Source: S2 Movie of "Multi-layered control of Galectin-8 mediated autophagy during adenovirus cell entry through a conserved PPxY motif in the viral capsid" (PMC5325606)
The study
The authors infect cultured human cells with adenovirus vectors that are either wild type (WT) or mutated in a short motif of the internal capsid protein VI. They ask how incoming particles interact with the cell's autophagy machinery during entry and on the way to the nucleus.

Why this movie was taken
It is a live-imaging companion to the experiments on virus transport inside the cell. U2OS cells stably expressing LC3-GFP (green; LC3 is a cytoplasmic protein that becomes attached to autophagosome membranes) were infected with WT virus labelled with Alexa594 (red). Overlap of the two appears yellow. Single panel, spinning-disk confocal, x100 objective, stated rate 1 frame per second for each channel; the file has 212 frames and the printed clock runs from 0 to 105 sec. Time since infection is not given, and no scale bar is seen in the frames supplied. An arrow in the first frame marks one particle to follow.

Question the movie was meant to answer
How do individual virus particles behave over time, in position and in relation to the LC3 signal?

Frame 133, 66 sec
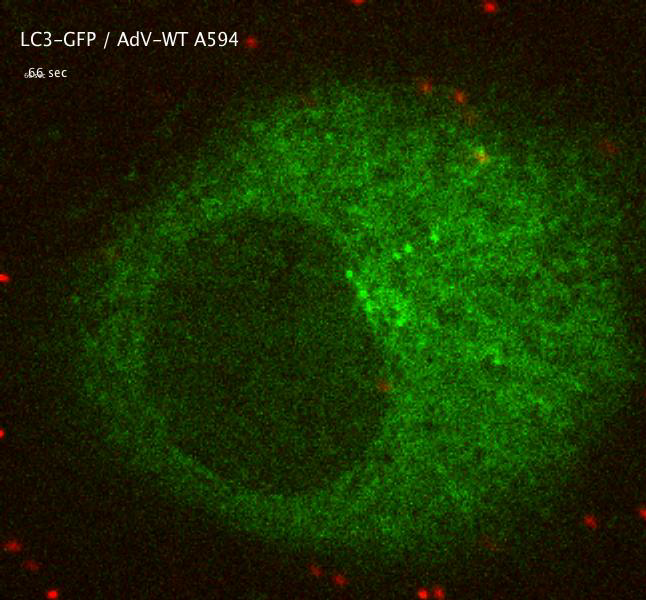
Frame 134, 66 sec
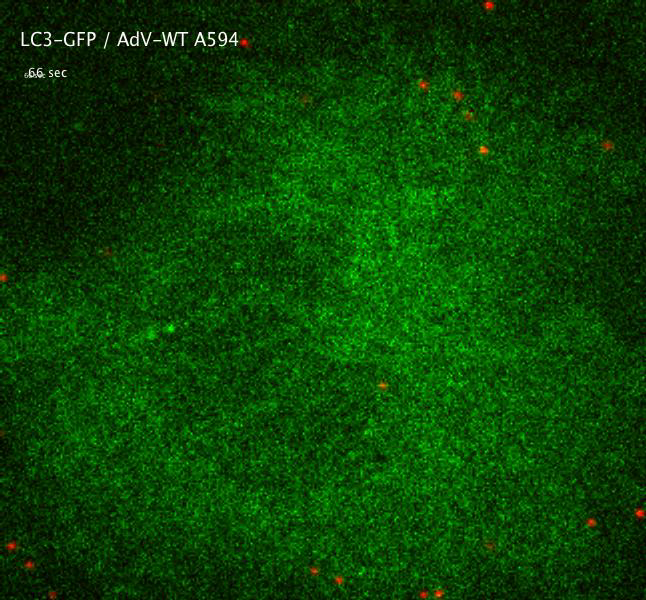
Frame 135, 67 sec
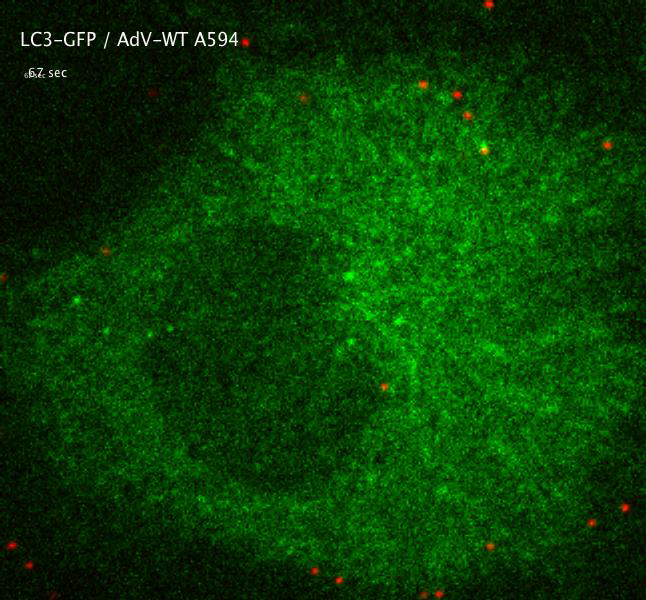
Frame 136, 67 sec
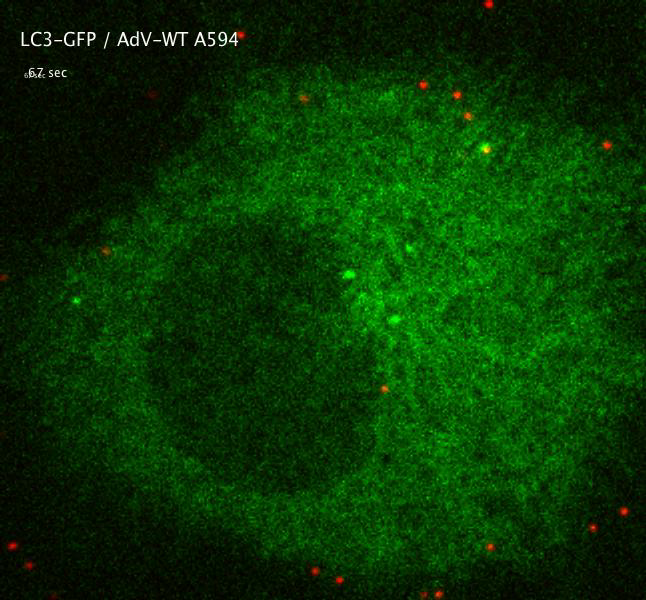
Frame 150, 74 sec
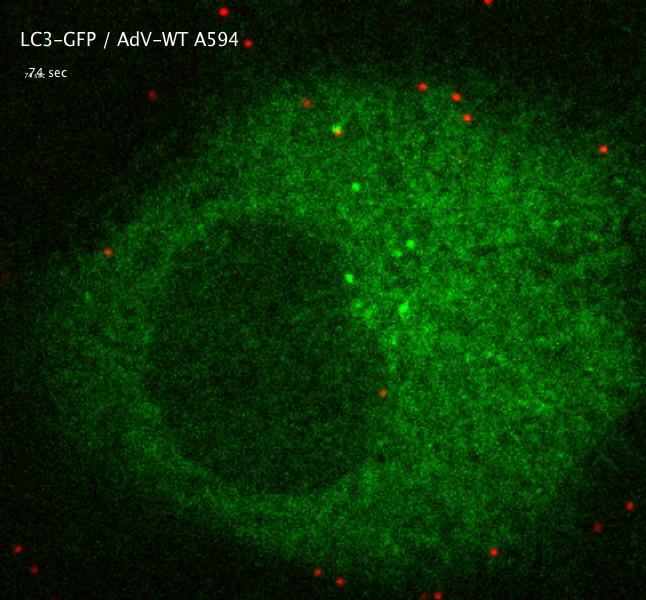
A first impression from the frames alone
A virus is carried from the periphery to the nuclear area while still paired with an LC3-marked compartment. Seen: after about 60 s held at the margin, the virus makes three separate runs (about 62-65, 68-71 and 78-84 s). The LC3 punctum rejoins it at each stop, including over or under the nucleus. Known: the usual picture is that the capsid leaves the ruptured endosome before it uses microtubules. Inference: motor transport may not need prior escape from LC3-marked membrane, so a damaged endosome or forming autophagosome could itself be motile with virus aboard. LC3 alone does not identify the membrane or show rupture, and this is one particle.

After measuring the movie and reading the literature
LC3 rides along with one moving virus
One adenovirus particle travels from the cell edge to the nuclear area with its LC3 spot (a marker of autophagy membranes) still beside it; the apparent gaps during fast movement fit the two colours being recorded one after the other, and the paper already reports the shared movement.

Not testable here: simultaneous colours, the identity of the LC3 membrane, motors, mutant virus, or a second particle. The claim covers one virus, three runs and 16 large-step frames.

Adenovirus breaks its endosome soon after uptake, and the cell marks the damaged membrane with LC3. The usual picture is that the capsid then leaves and is carried to the nucleus by dynein. The first reader saw one virus make three runs inward with an LC3 spot that rejoined it at each stop, and suggested that it may be moved while still on LC3-marked membrane.

The event is real. The particle waits about 60 s by the printed clock, then moves in frames 125-130, 137-142 and 158-168. In single frames LC3 seems to fall behind and catch up. An open search for the brightest green spot near the virus places it on the virus's own path, behind it, in 16 of 16 large-step frames; green from other frames gives 2-4 of 16, and shifted positions at most 3. The gap averages half a step (0.51, R2 0.90), as expected if green was recorded before red. A spot trailing at constant distance fits worse overall (0.74), but equally well in run 1 (0.81 against 0.82). My earlier fit was biased by its search corridor and is not relied on. Over the nucleus, frames 166-167 are no brighter than background maxima, so pairing there rests on the stop that follows. A fast LC3-negative particle shows no companion.

So virus and LC3 most likely travel together, including during the runs. The reader's refuting condition, separation during runs, is not seen, although non-simultaneous channels cannot fully exclude it. What the LC3 marks is unknown: a ruptured endosome, a small phagophore, or LC3 on an escaped capsid. Whether LC3 helps or only rides, and which motor acts, is also untested. The other movie shows LC3 acquisition in place with no run to compare: 0 of 1.

The source paper already reports this. S7 Fig arrows this same particle at three positions; the text says virus often moved in association with LC3; the Discussion proposes LC3-associated transport; Fig 11 draws it with a question mark on an escaped capsid. ATG5 depletion reduced MTOC accumulation. Figs 4 and 7 add no transport data. Later adenovirus passages read did not settle it.

Verdict: observation confirmed; shared movement supported in one particle; transport before escape untested; already in the source paper. What remains is a caution: the gap during runs should not be read as LC3 leaving and returning.

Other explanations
1. LC3 separates and a different LC3 spot is met at each stop: about 4%. Against: 16/16 on path, versus at most 4/16 in the nulls. For: weak signal in frames 166-167.
2. LC3 membrane trails on a tether or tubule: about 8%. For: run 1 fits it equally (0.81 v 0.82), and lag fraction varies. Against: pooled and runs 2-3 fit delay better.
3. Bleed-through of red into green: under 2%. Against: the two are spatially apart in runs, and bright red particles lack green.
4. Diffusion or cell drift rather than motors: about 10%. Against: 30-60 px directed steps while neighbours stay fixed. No motor marker.
5. Virus in LC3-marked membrane versus escaped capsid carrying LC3: not separable here. The paper's EM shows WT in the cytosol at 30 min, which argues for escape in general but not for this particle.

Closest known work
Nearest: PMC5325606 (opened; the source). Same particle, same LC3-associated movement. Left as new: only the measurement that the in-run gap behaves as a recording delay.
PMC9342788 (opened, passages): adenovirus, Gal8/TBK1-driven autophagy at rupture; mentions autophagy possibly "providing additional transport means"; no co-transport result in the passages read.
PMC7564661 (opened, passages): review; virus association with ruptured, LC3-associated membrane is transient.
PMC2841620 (opened, passages): PPxY motif needed for microtubule-dependent protein VI movement and MTOC targeting; no LC3 in the passages read.
PMC3185697 (opened, passages): directed adenovirus runs of 0.2-2 um/s, particles taken as cytosolic.
PMC12154174 (opened, passages): LC3-pericentrin dynein adaptor in influenza entry, independent of autophagy; a different virus.
PMC5983873 and PMC12834135: abstracts only.

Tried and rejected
Corridor regression of a check: corridor biased, replaced by the open search. Constant-distance tether: worse pooled, not rejected for run 1. Moved or spliced field at 133-136: neighbours nearly unchanged. Bleed-through. LC3 loss over time: red falls too. A second LC3-positive run: track scan gave no convincing one; two short candidates in the main movie were listed (starts 307,69 and 359,89), only the second was examined and it is LC3-negative. Absolute speed: no scale, uncertain clock. The first automatic track jumped to a neighbour near frame 138 and lost 158-160; positions re-located with hand seeds.

